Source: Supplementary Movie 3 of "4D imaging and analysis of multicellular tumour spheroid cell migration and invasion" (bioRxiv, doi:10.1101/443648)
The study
The authors grow human glioblastoma cells (U87-MG) as compact 3D spheroids, embed them in a 1:1 mix of Matrigel and growth medium, film them live by lightsheet microscopy, and track nuclei to measure cell movement within the spheroid and in the surrounding matrix, with or without drugs.

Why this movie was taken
It is the 17AAG condition of the drug tests. 17AAG inhibits the chaperone HSP90; it was added at 0.5 µM when the spheroid was embedded. The spheroid was 3 days old and about 300 µm across at the start. All cells stably express H2B-mRFP, which marks nuclei (shown in grey); the matrix is not labelled. Single panel; each frame is a maximum intensity projection through z, so depth is lost. Stacks were taken every 3 min; the printed clock runs from 0 h to 23 h. Scale bar 100 µm. No drug name is printed in the frames; the treatment is taken from the caption.

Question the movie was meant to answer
How do the cells of a 17AAG-treated spheroid behave over about a day, both within the spheroid and at its border with the matrix?

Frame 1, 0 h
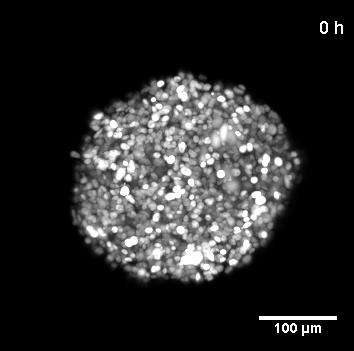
U87-MG glioblastoma cells here form a compact spheroid, held together by cell-cell contacts and by matrix they secrete themselves. H2B-mRFP sits on their chromatin, so only nuclei are visible; cell bodies, protrusions and the surrounding Matrigel must be inferred. In untreated spheroids of such cells, rim cells typically grip the matrix through integrins, extend actin-driven protrusions and pull themselves outward, while inner cells shuffle among neighbours. HSP90 supports this by keeping client proteins folded and active, among them receptor kinases, AKT and focal adhesion kinase. 17AAG blocks its ATP site, so clients are generally degraded over hours. The experiment therefore asks whether motility, both inside and at the border, fades as these clients are lost.

At 0 h the cells have not invaded: nuclei are densely packed in a mass roughly 300 µm across, with an abrupt edge and no separate nuclei in the matrix. A few rim nuclei project slightly, which probably reflects surface roughness rather than migration. Nuclear brightness varies widely, probably through unequal reporter expression, with some condensed mitotic or dying chromatin possible; the brightest cluster near the lower rim may partly be nuclei overlapping in projection. This is the starting state, before any drug effect can be judged.

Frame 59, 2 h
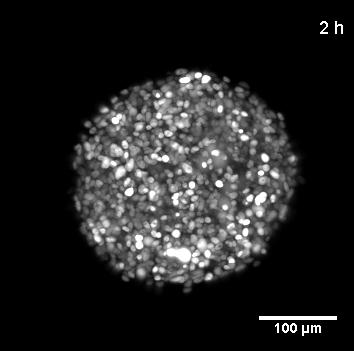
Cells inside the spheroid are still motile two hours into 17AAG exposure, rearranging individually without leaving the mass. One bright nucleus right of centre shifts about 10-15 µm while a bright pair nearer the right rim barely moves, so drift or rotation of the whole spheroid cannot explain it all. Such neighbour exchange needs actomyosin contraction and adhesion turnover; these probably still work because client proteins usually take hours to fall after HSP90 is blocked. The bright group near the lower rim shifts and elongates but stays together, which makes chance overlap less likely and favours neighbouring bright cells.

At the border the outline becomes rounder, perhaps through cell-cell tension and local rearrangement, while its width stays near 300 µm. A few nuclei at the lower pole now sit about 10 µm beyond the edge, and from about 2.5 h a faint nucleus projects a similar distance from the right flank. These are probably the first attempts to enter the matrix, but none has travelled farther. The general dimming could be bleaching, so it does not show cell death.

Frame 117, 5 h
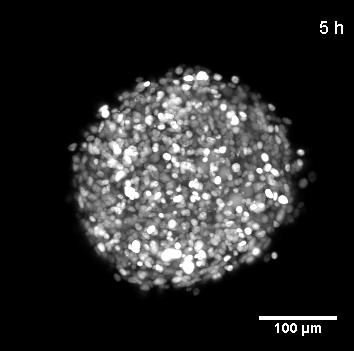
U87-MG cells are now crossing from the spheroid into the matrix, so 17AAG has not stopped invasion by 5 h. On the right flank, the nucleus that began to project before 3 h stays outside and others join it from about 4 h; several now lie beyond the rim, the farthest about 20-25 µm out, and another has left at the lower right. The main mass stays near 300 µm wide, which fits individual escape better than general expansion. These cells probably still have enough integrin-FAK signalling and actomyosin force to pull on Matrigel, with client loss incomplete. The nucleus at the lower pole advances little, so crossing the edge does not ensure sustained invasion.

Inside, neighbours continue to exchange: the bright lower group stretches, then splits at about 5 h, one part moving toward the rim. At over 30 µm long it was too large for a single dividing nucleus, so its cells probably separated.

Nuclear signal has recovered since 2 h, so bleaching alone does not explain the earlier dimming.

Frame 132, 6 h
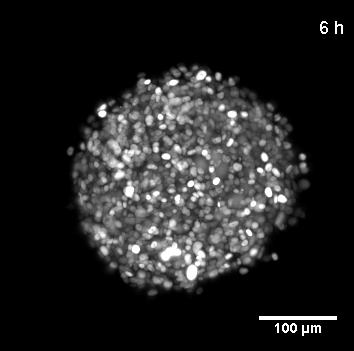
Invasion continues slowly: escaped U87-MG cells stay close to the spheroid and gain little ground. On the right flank, the cells that left earlier mainly shift about 5 µm, partly along the border. The faint outermost nucleus slides back about 10 µm within roughly half an hour and comes to lie against, or over, its neighbour, so the most advanced cell has lost ground rather than simply faded. The detached lower-right cell hardly moves, and the lower-pole cell slides sideways by a few micrometres. New nuclei nevertheless protrude from the lower rim, so cells are still starting to cross.

Motility inside persists. The bright part that split off from the lower group moves about 10 µm farther toward the rim while its former partner stays nearly still, pointing to local movement rather than whole-spheroid drift. Short advances at the border could reflect dense Matrigel, adhesion to the spheroid or early loss of HSP90 clients needed for traction; this interval cannot separate these. Renewed dimming across the spheroid again says little about cell health.

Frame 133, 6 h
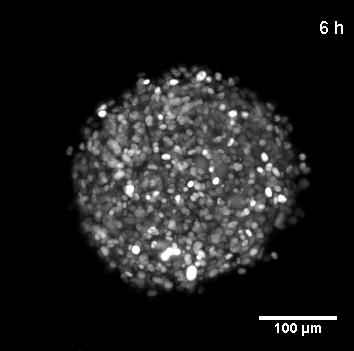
The spheroid barely reorganises over this short interval, with the clock still at 6 h: most U87-MG nuclei keep the same neighbours and move only a micrometre or two. At the border, the escaped right-flank cells hold their places. The detached lower-right cell and its neighbour along the lower rim shift by about 2 µm, without advancing outward, and no new cell clearly crosses. Slow traction through Matrigel would look like this over minutes, so the pause is not evidence that 17AAG has stopped migration.

Inside, the large lower bright group looks slimmer, but nuclei across the mass also dim, so this may reflect signal loss rather than cells separating. One small, narrow, bright body right of centre dims and looks less compact. It could be a metaphase plate seen edge-on or condensed dying chromatin, but neither anaphase nor fragmentation is resolved.

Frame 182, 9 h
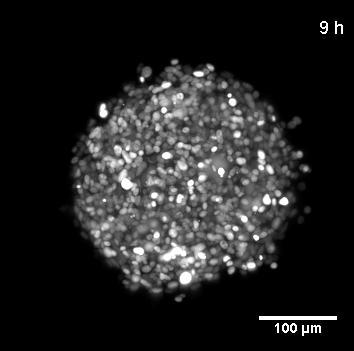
U87-MG cells keep leaving the spheroid between 6 and 9 h of 17AAG, now at several points around the border. On the upper right flank, two nuclei emerge from about 7 h and end roughly 20 µm beyond the rim, while others move out at the top and lower pole. Escape still does not become sustained invasion: the older right-flank cells gain little ground, the detached lower-right cell slides about 10-15 µm along the border, and a nucleus that projected from the left rim no longer sits apart. Cells can therefore probably still generate traction, but adhesion to the spheroid, dense matrix or partial client loss may limit persistence.

Inside, a bright nucleus right of centre travels about 14 µm while another near the centre hardly moves, so local motility persists. The lower bright group stays compact until about 8 h, then becomes patchy, supporting several neighbouring cells separating. Tiny bright puncta in the interior could be apoptotic chromatin, but no nucleus is clearly seen fragmenting. The main mass stays near 300 µm wide.

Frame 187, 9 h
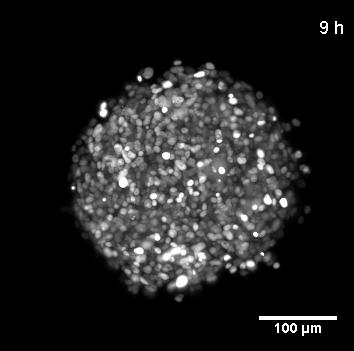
Single U87-MG cells can still move quickly after just over nine hours in 17AAG, although the spheroid as a whole barely reorganises in these roughly 15 minutes. The very bright nucleus near the lower rim slides about 6 µm, mostly along the border, and becomes more oval, while a bright nucleus on the left shifts about 5 µm. Several other bright nuclei hardly move, so these are local movements. The steady slide and stretching probably reflect actomyosin forces squeezing the cell between neighbours, although rotation of the nucleus could also change its outline.

At the border, escaped right-flank cells mostly hold position, and the detached lower-right cell gains 3-4 µm. A small, compact bright body moves about 7 µm to the left edge; it could be a condensed, dying nucleus being pushed out rather than an invading cell.

Above centre, an elongated nucleus looks granular, with a bright spot at one end. Chromatin condensation or fragmentation is possible, but overlap in projection could look the same.

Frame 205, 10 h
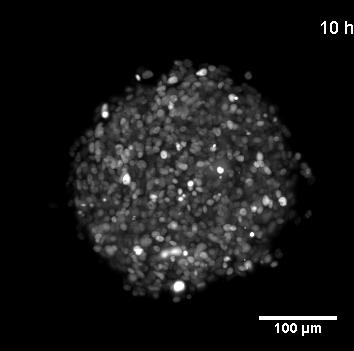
Border cells are still entering the matrix at about 10 h, but advance at one place is offset by retreat at another. On the left flank, a faint nucleus separates from the rim at about 9.5 h and moves out to roughly 25 µm, and another now stands clear of the upper right rim by roughly 15 µm. On the upper right flank, however, the pair of nuclei that left at about 7 h draws back by about 15 µm, mostly between 9.4 and 9.7 h, and settles against the rim, while neighbours lower on that flank mostly hold position. Traction therefore persists in some cells, and the nearly unchanged main mass again argues against collective expansion. One escaped nucleus low on the right flank brightens and becomes two-lobed in the last few minutes, so its chromatin is probably condensing, for division or for death.

Within the spheroid, the very bright lower nucleus moves about 7 µm toward the border and rounds up, so its earlier elongation was reversible, fitting temporary squeezing or rotation. The elongated bright group above it remains joined, weakening the earlier suggestion that its cells were separating.

The granular elongated nucleus above centre has given way to small bright bodies, which makes chromatin fragmentation somewhat more plausible, though overlap remains possible. The compact body at the left edge disappears, which fits dying debris better than sustained invasion.

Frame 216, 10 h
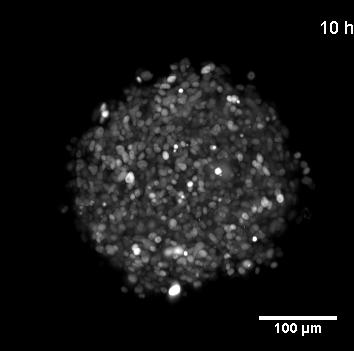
One U87-MG cell outside the spheroid probably dies, while other border cells move in pulses at about 10 h. Low on the right flank, the two-lobed escaped nucleus parts into two bright, compact bodies about 9 µm apart at 10.3 h, but within another 15-20 minutes a ring of small specks is left. Normal daughters would rebuild nuclei, so apoptosis, or a division that failed, fits better.

The very bright nucleus at the lower rim first stays near its place, then within roughly 10 minutes elongates outward and advances about 10 µm, before slipping back a few micrometres and tilting along the rim. It stays single, so division does not explain the stretch. Probably the cell protrudes, squeezes its nucleus forward by actomyosin contraction, then loses some grip, so 17AAG has not abolished fast force generation. Another bright nucleus slides about 9 µm along the top rim.

On the left flank, the leading nucleus reaches about 30 µm from the rim by 10.5 h and is then lost from view, while a second comes out behind it to about 15 µm. Escaped cells on the right flank form a short chain but gain little ground, the upper-right pair stays against the rim, and the main mass keeps its size.

Inside, a small compact bright body appears near the top and persists, probably condensed chromatin, mitotic or dying.

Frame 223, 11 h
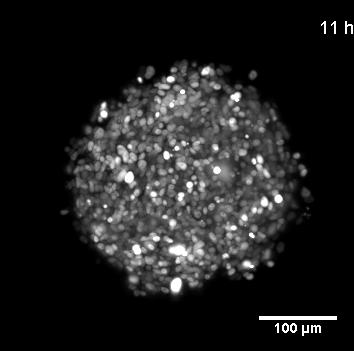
Border U87-MG cells reverse direction as readily as they advance. The very bright lower-rim nucleus draws back about 7 µm toward the spheroid, mostly early in the interval, then nearly stops while turning its long axis across the rim. A nucleus that stood apart at the lower left no longer does, and the detached lower-right cell shifts about 5 µm back toward the mass. Actomyosin contraction probably still works, but these cells may be held by neighbours or lose grip on Matrigel; weakened integrin-FAK signalling after HSP90 block is one possible cause.

Elsewhere, a nucleus at the upper-left rim tilts and moves about 7 µm outward, while the detached upper-right cell holds its place.

Inside the lower-right flank, a small, very bright body changes from round to elongated while shifting about 6 µm, without separating into two. It is probably condensed chromatin, mitotic or dying. Beyond the right rim, the ring of specks left by the escaped nucleus stays scattered and rebuilds no nucleus, which strengthens the case that this cell died. Overall brightening again argues against irreversible bleaching.

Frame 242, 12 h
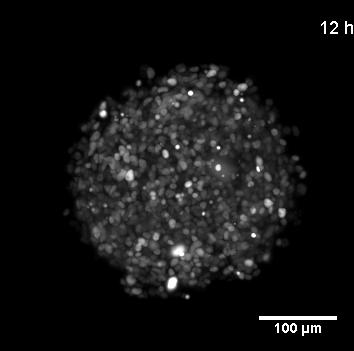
U87-MG cells keep probing the matrix near 12 h, but outward steps are again largely offset by returns. A faint nucleus comes to stand about 10-15 µm off the upper right flank. The detached upper-right cell draws back roughly 10 µm to the rim, and the outermost right-flank nucleus, which had reached more than 20 µm from the rim, retreats until only about 10 µm separates them. Contraction thus persists, while lasting grip on Matrigel probably does not; neighbour adhesion or loss of HSP90 clients could each explain this.

Along the right flank, a bright nucleus slides nearly 20 µm, with much of that move late, so fast local migration survives.

Several small, compact bright bodies persist while ordinary nuclei dim. The lower-right one rounds up again without dividing, and another near the centre forms where faint specks lay, making dying chromatin more likely than normal mitosis there. The body near the top drifts about 10 µm, probably carried by neighbours. General dimming makes such bodies stand out, so increased death is unproven.

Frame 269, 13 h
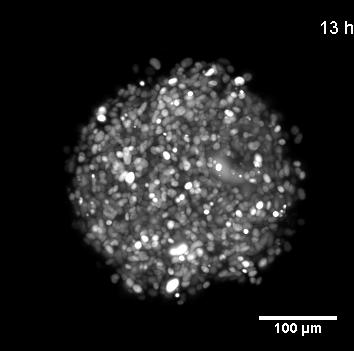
Cell death now becomes the best explanation for some of the compact chromatin, while motility continues. At the right flank, the bright nucleus that had been sliding along the border stays whole until about 13.1 h, becomes angular, then within about 10 minutes sheds several small bodies beside a compact remnant. Stepwise fragmentation of a single nucleus, with unequal pieces, fits apoptosis much better than anaphase; lost survival signalling such as AKT is one possible cause, though the cause is not reported here.

Right of centre, a diffuse haze extends about 30 µm from a compact bright body whose position barely changes. It lacks a nuclear outline, so it could be H2B-mRFP released from a damaged cell, or out-of-focus light. Below the centre, one compact body elongates and a second appears about 13 µm away; anaphase, fragmentation and a neighbour coming into view all remain possible.

At the border, an upper-left nucleus advances about 13 µm outward and two stand clear of the upper-right flank. Escape therefore persists, while the main mass stays near 300 µm.

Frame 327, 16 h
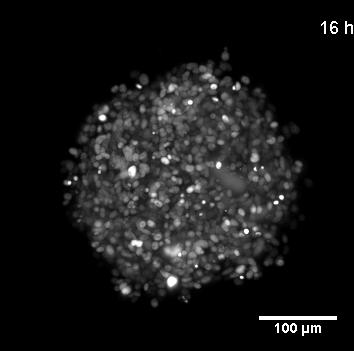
Cell death and motility continue side by side between 13 and 16 h, but movement inside is slowing: tracked inner nuclei now shift a median of just under 2 µm in half an hour, against almost 3 µm in the first three hours. Gradual loss of HSP90 clients would fit this decline. Compact chromatin bodies are now several times more numerous than at the start and last for hours without forming normal daughter nuclei, making normal mitosis unlikely. One at the lower right stays almost fixed. At the right flank, the pieces of the nucleus that broke up at 13 h gather into two bodies, which shift together about 15 µm along the border. Below the lower rim, a small bright body gives way to specks. These are probably apoptotic nuclei.

A nucleus emerges at the top around 15 h and stands roughly 20-25 µm out, tapered outward as if squeezed through matrix, though a speck at its tip could mimic this; another leaves the right flank at about 16 h. The upper-left escapee appears to draw back, and the very bright lower-rim nucleus rounds up, so sustained invasion still fails.

The lower bright group blurs while neighbours stay sharp, probably moving deeper or losing reporter. The haze persists but shifts away from its compact neighbour, weakening my suggestion of leakage from that cell.

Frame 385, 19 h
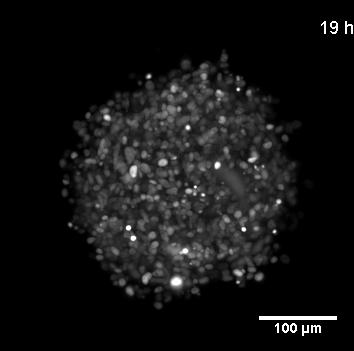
Cell death becomes more prominent from 16 to 19 h, though surviving cells still move. At the lower left, a bright doublet parts into two compact, round bodies by about 17 h. They shift inward, then sit nearly still about 15 µm apart. Normal anaphase daughters would probably decondense within this time; these stay compact for roughly two hours, favouring apoptotic chromatin in neighbouring cells or one fragmented nucleus. Near the centre, a bright nucleus stays whole until about 18 h, then gives way to a cluster of specks, another likely apoptosis. Loss of AKT survival signalling is one possible cause.

Above the lower rim, an oval nucleus gives way to a compact bright body within minutes at about 17.3 h, probably by condensing. The body then travels roughly 30 µm through the spheroid until it lies against another compact body just before 19 h, perhaps carried by motile neighbours.

At the border, the top escapee stays put and the very bright lower-rim nucleus slides about 5 µm along the rim. A small bright body at the upper left first slides about 10 µm along the border with no outward gain, then moves out by about 7 µm, mostly between 18.3 and 18.9 h. The mass remains near 300 µm, so invasion still is not sustained.

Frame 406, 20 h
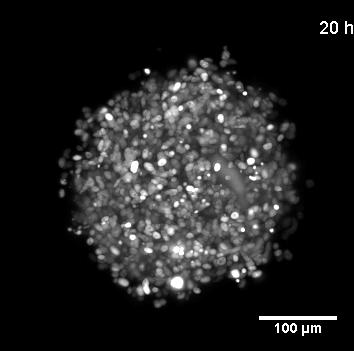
Dying and migrating U87-MG cells still share the spheroid from 19 to 20 h. In the lower bright group, the compact body that arrived before 19 h jostles beside its new neighbour and several smaller bodies, shifts a few micrometres rimward and back, and ends as part of a tight cluster. Since at least two bodies were separate before they met, several dying or rounded cells lying together explain the cluster at least as well as one nucleus fragmenting. Near the centre, the fragments stay clustered without rebuilding nuclei, supporting the earlier reading of apoptosis. The upper body of the lower-left pair becomes broader and fainter relative to its surroundings, perhaps through chromatin breakdown or a move in depth.

At the lower rim, an elongated nucleus first lies along the border, then late on turns outward and advances about 11 µm. The cell is probably pulling its nucleus behind a new protrusion, so contractile force persists in some cells. The small upper-left body gains another 7 µm outward, while the very bright lower-rim nucleus barely moves.

Brightening across the spheroid exposes more specks, so their greater number does not prove a burst of death.

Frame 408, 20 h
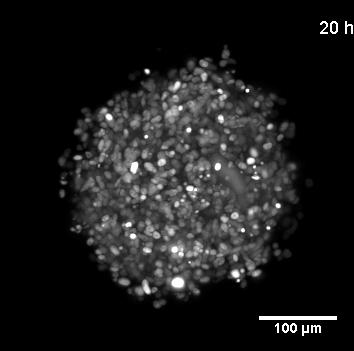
The spheroid is nearly static over these few minutes, but several compact chromatin bodies move while most surrounding nuclei stay put. One near the upper-right rim shifts about 5 µm outward, one at the lower right moves about 5 µm inward, and one above the centre slides roughly 4 µm toward the middle. Each moves the same way throughout, and their directions differ, which rules out whole-spheroid drift. If these are apoptotic remnants, as their long persistence elsewhere suggests, motile neighbours are probably pushing them or carrying them after engulfment; neither neighbour membranes nor uptake can be seen. A rounded, living cell moving passively would look similar.

In the lower bright group, the tight cluster resolves into distinct bodies, and the fragments near the centre also look more separate. This fits continuing apoptotic breakdown, but the general dimming also sharpens the gaps between them.

At the border, the lower-rim nucleus that had turned outward, the top escapee and the small upper-left nucleus all hold position, a pause too short to show that invasion has stopped.

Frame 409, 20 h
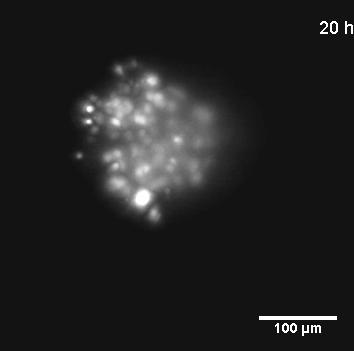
The U87-MG spheroid has not plausibly collapsed or died in this step. With the clock still at 20 h, the visible nuclei span only about 180-210 µm instead of roughly 300 µm, nearly all are blurred, and the far side fades away without a rim. Real compaction would crowd sharp nuclei together, and mass death would leave fragments spread across the old footprint; neither is seen. More likely the spheroid or its gel shifted, or focus was lost, so that only part of the spheroid is captured.

A very large, bright nucleus near the new lower edge may be the familiar lower-rim cell. If so, it sits over 100 µm from its former place, far beyond cell migration in this time, but its neighbours do not match convincingly enough to confirm identity.

The isolated nuclei at the left and below therefore cannot be counted as new invaders, nor the blurred clumps as apoptosis. This frame neither strengthens nor weakens the case for a 17AAG effect.

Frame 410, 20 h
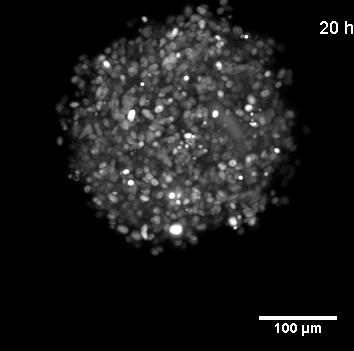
The U87-MG spheroid is intact, with the clock still at 20 h: densely packed, sharp nuclei again fill a mass roughly 300 µm across. Cells could not collapse and rebuild such an arrangement this quickly, so the preceding frame was an acquisition or focus fault, not a response to 17AAG. The whole pattern of nuclei has, however, shifted together by nearly 70 µm since before the fault, with neighbours unchanged. The sample or the imaging field was therefore displaced in bulk, and none of that distance is cell migration.

The familiar landmarks are back. The very bright lower-rim nucleus sits beside the outward-turned one, and the small upper-left body remains just outside the mass. The top of the spheroid now reaches the limit of the field and cuts through the top escapee, so further invasion there can no longer be followed. No new wave of invasion shows elsewhere.

Inside, the lower-left compact pair is still about 15 µm apart, and the central fragments and tight lower cluster have not rebuilt ordinary nuclei. This persistence supports apoptosis among many still-intact nuclei. The haze right of centre also remains, its origin unresolved.

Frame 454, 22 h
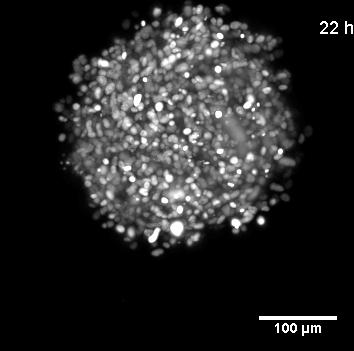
A minority of U87-MG cells still migrate quickly after 20 h in 17AAG, although the typical inner nucleus now moves only about 1.7 µm in half an hour, roughly 40% less than in the first three hours. Left of centre, a bright nucleus travels about 20 µm, mostly between 21.4 and 22 h, while bright neighbours move only a few micrometres, so contraction and adhesion turnover persist locally.

At the lower right, a nucleus steps about 12 µm outward early, then stays detached without advancing. A nucleus comes clear beside the upper-left escapee by late 21 h, and an elongated one protrudes from the right flank. At the lower rim, a bright nucleus appears late and stretches to about 20 µm, probably squeezed outward, though neighbours could overlap. The main mass stays near 300 µm: still individual escape.

The tight lower cluster disperses late into compact bodies about 20 µm apart. This fits several dying cells, or rounded neighbours, better than a single fragmenting nucleus. The glow left there may be deeper, out-of-focus chromatin. The lower-left pair persists, still favouring apoptosis.

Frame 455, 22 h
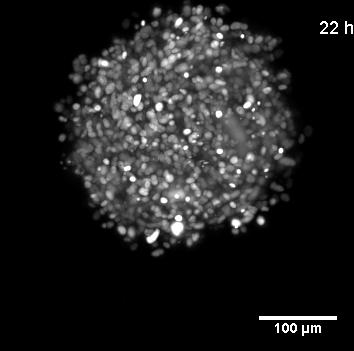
Most U87-MG cells hold their places over this short step, but one compact body jumps at the lower border after 22 h in 17AAG. This compact chromatin body, probably one of those that dispersed from the tight lower cluster, moves about 12 µm rimward in about 3 minutes until it nearly touches the very bright lower-rim nucleus, in projection at least. That nucleus and the other compact bodies hardly move, so drift cannot explain it. It is far faster than any tracked movement of the ordinary nuclei here, so it is unlikely to be crawling; a loose, dead or rounded cell suddenly pushed or pulled between neighbours fits better, though compactness alone does not establish apoptosis.

Next to it, the elongated rim nucleus bends into a broader, curved shape with little net advance, probably as its cell's contractile pull changes direction.

In the glow left by the lower cluster, a distinct compact spot now shows, supporting chromatin lying deeper there. Below the centre, a bright streak gives way to several faint ones, perhaps loose debris moving during the z-scan. Escaped cells gain no clear ground.

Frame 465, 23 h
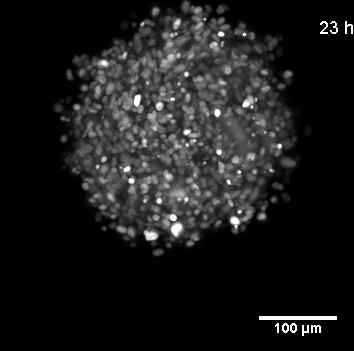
Some U87-MG cells are still locally motile at 23 h, while the spheroid remains about 300 µm across. At the lower rim, the bent nucleus turns to lie along the border without advancing, probably as its cell redirects its pull. The compact body beside the very bright nucleus slides about 7 µm, then stops while that nucleus stays almost in place; either a carried remnant or a rounded living cell still fits.

At the border, an upper-left nucleus moves about 9 µm outward and stands clear, but the detached lower-right cell shifts about 6 µm back along the rim. One of two far right-flank nuclei is no longer distinct, having retreated or dimmed.

Inside, the lower-left compact pair persists, still favouring apoptosis. Above the centre, a bright bar up to about 10 µm long turns through several angles over half an hour without parting; it could be a metaphase plate whose spindle rotates, or condensed debris.

After a day, then, cells move, though more slowly than at first, and repeatedly exit, yet invasion stays shallow. An untreated spheroid filmed in the same study sends many cells far into the matrix over this time, so weakened HSP90-dependent traction is a likely reason, though one spheroid per condition cannot prove it.

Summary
U87-MG cells in the spheroid probably move by actomyosin contraction and adhesion turnover, which HSP90 supports by stabilising kinases such as FAK and AKT. H2B-mRFP shows only their nuclei. At 0 h they form a compact mass with no clear escapees. Inner cells are rearranging by 2 h. Border cells begin to project from about 2.5 h and leave at several sites by 9 h. From 10 to 12 h they often advance and then draw back, so most stay within roughly 25 µm of the rim; the farthest reaches about 30 µm. Movement inside slows throughout: the median half-hour displacement of tracked inner nuclei falls from about 2.8 µm in the first three hours to 1.7 µm after 20 h, although a few nuclei still travel 20 µm. An escaped nucleus breaks into specks at 10-11 h, another at the right flank at 13 h and one near the centre at 18 h, probably through apoptosis. Compact chromatin bodies rise from about 6 per frame to 25-30 after 12 h. After an acquisition fault at 20 h, the spheroid lies about 70 µm from its former place with its landmarks intact, which is bulk displacement rather than migration. The projected mass enlarges by only about 12%, mostly along its shorter axis, from 270 to just over 300 µm.

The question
In 17AAG, cells inside the spheroid keep moving for the whole day but progressively less, and cells exit singly from 2.5-4 h without invading deeply. Two companion movies give the comparison. By about 18 h, only 3 nuclei lie more than 30 µm beyond the starting radius here, against about 100 around the untreated spheroid and over 200 around the cilengitide-treated one, which was larger. Inner displacement falls by about 40% here, by about 20% untreated (3.6 to 2.8 µm) and hardly at all with cilengitide. Compact bodies do not accumulate in either companion. This supports a 17AAG effect on invasion, on motility and probably on survival. The evidence is limited to one spheroid per condition, whose inner cells already moved less in the first three hours; projection hides depth, and brightness fluctuates. HSP90 client levels were not imaged, so the mechanism stays inferred; in other work 17-AAG lowers AKT activity and viability of U87-MG cells over 48-72 h [PMC3763420].

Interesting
First, compact chromatin bodies persist for hours, and some travel 20-30 µm; one jumps about 12 µm in 3 minutes, too fast for crawling. They could be apoptotic remnants pushed, carried or engulfed by neighbours, or rounded living cells. I am fairly confident that some are dead, because two nuclei can be followed frame by frame as they fragment, but unsure about engulfment. A caspase-3/7 reporter with a membrane label, in treated and untreated spheroids, would test this.

Second, the very bright, roughly 15-20 µm nucleus at the lower rim can be followed from the split of the lower bright group at about 5 h until 23 h without dividing. A search for anaphases found none here and one clear case in the untreated movie, too few to show arrest, and one possible metaphase plate at 23 h had not parted. In other cancer lines 17-AAG causes G1, G2 or M accumulation depending on genotype [PMC3049797]. Confidence is low, because saturation enlarges bright nuclei. DNA-content measurement and a FUCCI reporter would help.

Third, a compact bright nucleus right of centre wanders 10-15 µm in the first nine hours, then moves less than 10 µm in the next fourteen, as an elongated haze some 40-45 µm long develops beside it. This might mark dead material or a cell-poor pocket, or only scattered light. Confidence is low; single z-planes with a viability dye and a matrix stain could distinguish these.

